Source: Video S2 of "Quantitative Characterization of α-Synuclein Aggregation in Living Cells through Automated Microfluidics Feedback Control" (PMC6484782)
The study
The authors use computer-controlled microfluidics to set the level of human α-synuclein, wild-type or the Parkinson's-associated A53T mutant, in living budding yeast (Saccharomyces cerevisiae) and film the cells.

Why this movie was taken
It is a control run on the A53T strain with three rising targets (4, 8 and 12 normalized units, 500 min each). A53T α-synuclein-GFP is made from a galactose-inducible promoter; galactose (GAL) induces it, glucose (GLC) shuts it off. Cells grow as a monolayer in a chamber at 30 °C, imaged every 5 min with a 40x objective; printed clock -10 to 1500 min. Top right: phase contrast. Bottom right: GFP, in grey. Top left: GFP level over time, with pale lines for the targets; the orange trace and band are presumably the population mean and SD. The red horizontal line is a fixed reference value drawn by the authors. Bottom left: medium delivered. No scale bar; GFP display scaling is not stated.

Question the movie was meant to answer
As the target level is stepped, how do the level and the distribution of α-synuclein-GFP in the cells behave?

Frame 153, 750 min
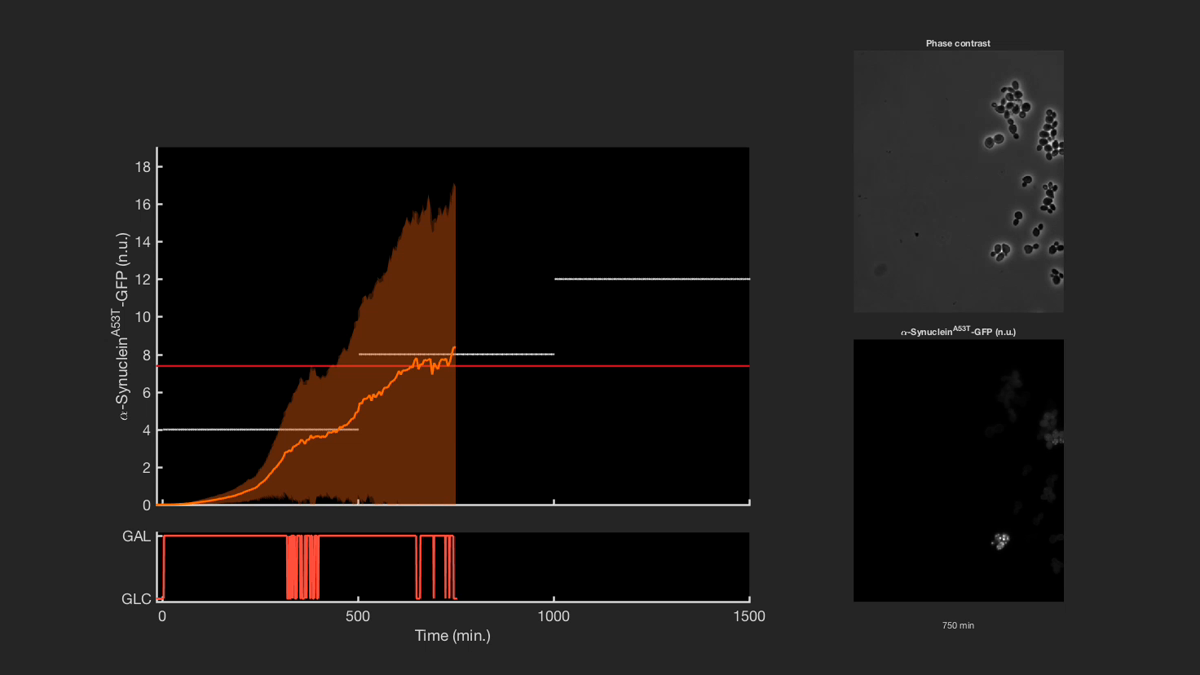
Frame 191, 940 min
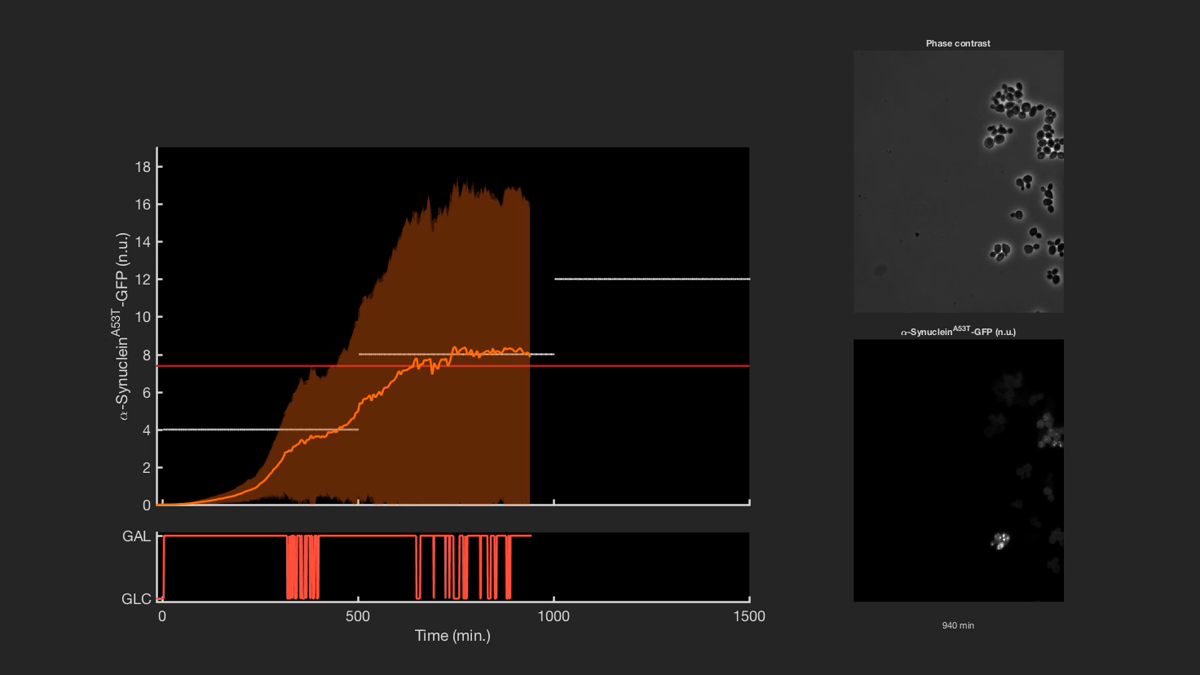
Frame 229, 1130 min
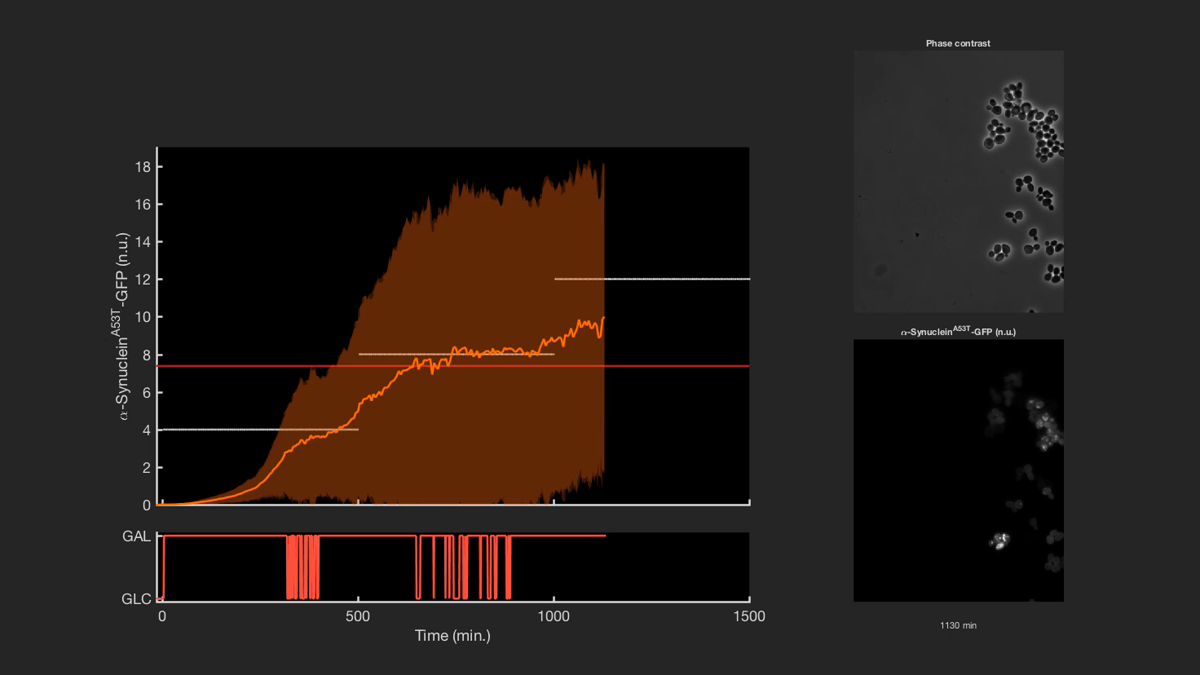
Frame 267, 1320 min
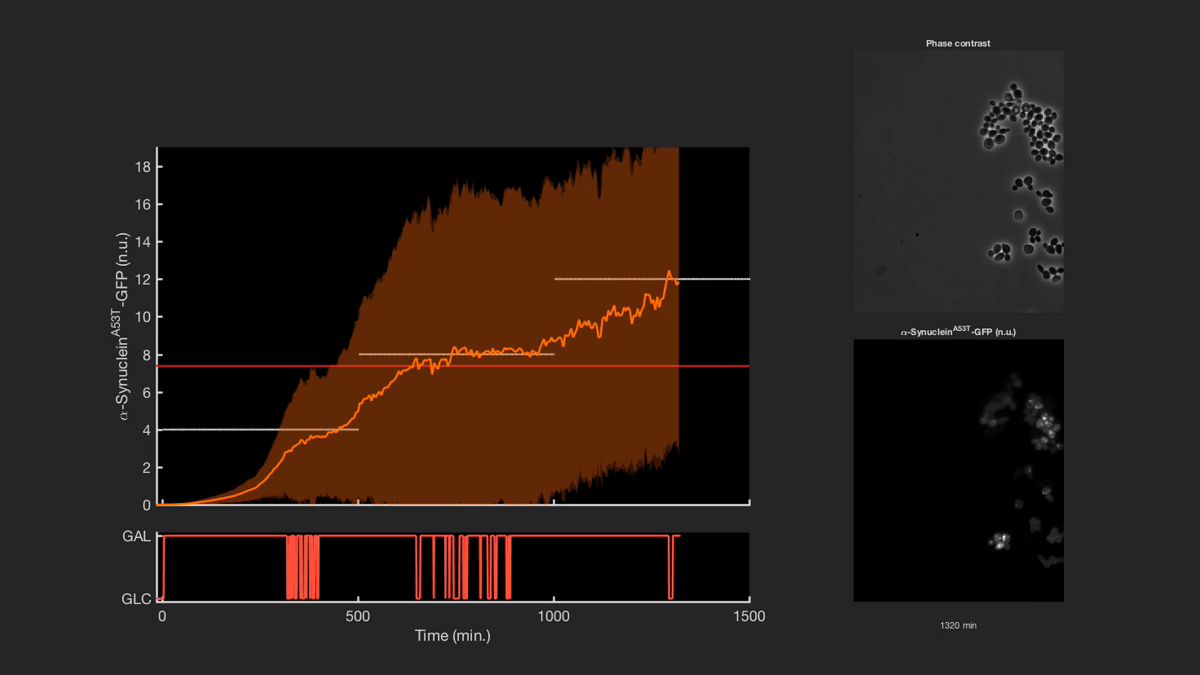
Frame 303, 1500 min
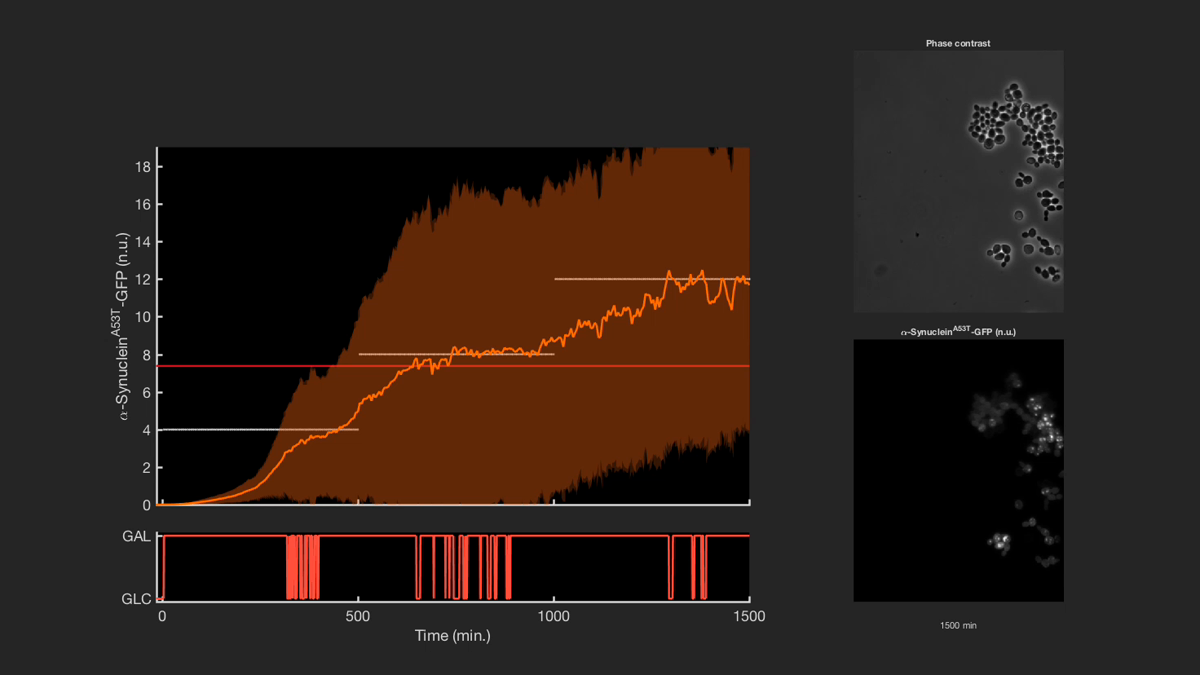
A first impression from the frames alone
SD stays about constant for some 850 min while the mean rises by half, and the lower edge lifts only once glucose pulses stop. Seen: from about 650 min the band half-width stays near 8-9 units. Under pulsed control (650-890 min) the lower edge stays at zero and relative spread stays near 1. Once galactose is uninterrupted, the lower edge leaves zero (about 1000 min) and reaches about 4 by the end, and relative spread falls to about two-thirds. A purely proportional gain in expression would widen the SD with the mean. A constant SD suggests an added shift, or a dim subpopulation switching on while the bright one has saturated. Inference: feedback on the mean may itself preserve the split. When a few very bright cells satisfy the target, glucose is given to everyone, and weakly induced cells may be held off the GAL positive-feedback loop. Long continuous galactose would then recruit them. Loss of dim cells and a small sample could also raise the lower edge.

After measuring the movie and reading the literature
Four bright yeast cells explain the constant spread
In this one small field, the spread of alpha-synuclein levels stays flat while the average rises mainly because four very bright cells (of about 58) stop brightening, fade and are outnumbered while the others brighten roughly in proportion; glucose pulses and recruitment of dark cells are not needed to explain it.

First, the limits. One field, 50-90 related cells, autoscaled GFP without the authors' mCherry correction; no matched open-loop or GFP-only run exists; there is no second A53T population movie. Why some cells are bright is untested.

The plotted feature is real. The band half-width stays near 8 units from 650 min while the mean rises from 7.5 to about 12, and the lower edge leaves the axis at about 930-1000 min. Axis clipping hides the lower edge early and the upper edge late.

The images suggest why. One family, 4 of about 58 cells at 800-900 min, holds about 36 units per cell against 6 elsewhere, and 63-73% of the variance. Removing these four lowers CV more than any random deletion of four in 2 of 3 frames tested. After 890 min all 4 of 4 fell, while 20 of 27 other tracked cells rose. By the end they are 4-5 of 86 cells with about a quarter of the variance. Among the others, tracked final level is close to proportional to starting level (log-log slope 1.1; 27 tracks of 890-1235 min) with no excess gain in dim cells. So two opposite trends nearly cancel. The cancellation is not exact: my calculation gives a late SD of 10.1 against 9.2 measured, and CV without the four still falls from 0.86 to 0.76; removing a second bright colony at the right edge turns this into a rise, 0.49 to 0.58. About half the cells could not be tracked.

The feedback story is weakly opposed, not disproved. Only 1 of 3 medium windows fits it: unbroken galactose at 405-640 min raised relative spread, and renewed pulses at 1290-1395 min did not stop the lower edge. Of cells starting below 1 unit, 0 of 2 were recruited by 1235 min, a tiny count. In its favour, near-dark cells became fewer (about 3.0 of 56 to 1.4 of 81) and dim regions rose more slowly during pulses, which reduced dose also predicts. The wild-type movie's lower edge rises under pulses, as A53T Figs 2D and 3E allow, and cells came from raffinose, a history reported to give fairly uniform induction (PMC5293160).

Fig 3F plots this band, Fig 4B shows very bright A53T rows, and Fig S1 shows relative spread falling with expression without feedback. What remains is bookkeeping: four cells carry much of one published error band.

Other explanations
(1) Mean feedback keeps a split and long galactose recruits dark cells, about 5%. Against: of cells tracked from below 1 n.u., 0 of 2 passed 2 n.u. in 890-1235 min and 0 of 1 by 1500 (very few); 2 of 3 medium windows go the wrong way; the steadily dim lower-middle cell was at 0.4-0.5 n.u. at 185 min, like the population mean then (0.49), and still 0.4-0.6 at 1490, so it is low, not proven non-inducing, and was not recruited. For: non-bright cells below 0.5 n.u. fall from about 3.0 of 56 (885 min) to 1.4 of 81 (1485 min), and those below 1 from 4.4 to 2.8, partly but not only dilution; and dim regions were nearly flat in the pulsed phase and most rose after it, which lower galactose dose also predicts. (2) Additive shift: disfavoured, track slope about 1.1 and IQR exponent 1.09. (3) Dim cells lost or dropped: minor contributor, not excluded; my mask drops some phase-pale cells, but fixed regions themselves brighten. (4) Saturation: display not saturated (0-1 pixels at or above 250 in sampled frames); camera saturation cannot be checked, though 4 of 4 bright cells falling is not a fixed ceiling.

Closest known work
PMC6484782 (source, opened): Fig S1, relative spread falls as expression rises, no feedback; does not name the few-cell origin. PMC4022480 (opened in passages): same style of GAL1 feedback control in yeast; CV does not change appreciably; no bright family, no alpha-synuclein. PMC5293160 (opened in passages): long glucose growth makes GAL induction delayed and transiently bimodal, induced cells outgrow the rest; cells pre-grown in non-repressing media (glycerol, raffinose) induce fairly uniformly, which speaks against a hidden off-population here. PMC5613028 (only title and abstract returned): GAL1 noise in ageing cells. PMC8373380, PMC4557116 (abstracts only): GAL bimodality; slow-growing subpopulations. Left as new: only the numerical attribution of this one band to four cells.

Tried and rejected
Pulse-linked lifting (1 of 3 windows fits). Late recruitment: an apparent rise in a lower-middle region was a neighbouring cell entering the box; the dim cell itself stayed at 0.4-0.6 n.u.. My earlier label 'non-inducing' for that cell was withdrawn, and so was 'nearly all cells already expressing': at 660 min 4.0 of 46 non-bright cells are below 0.5 n.u. and autofluorescence is not calibrated. Display saturation. Additive shift. Not possible: mCherry normalisation, open-loop schedule matched for dose, GFP-alone control.

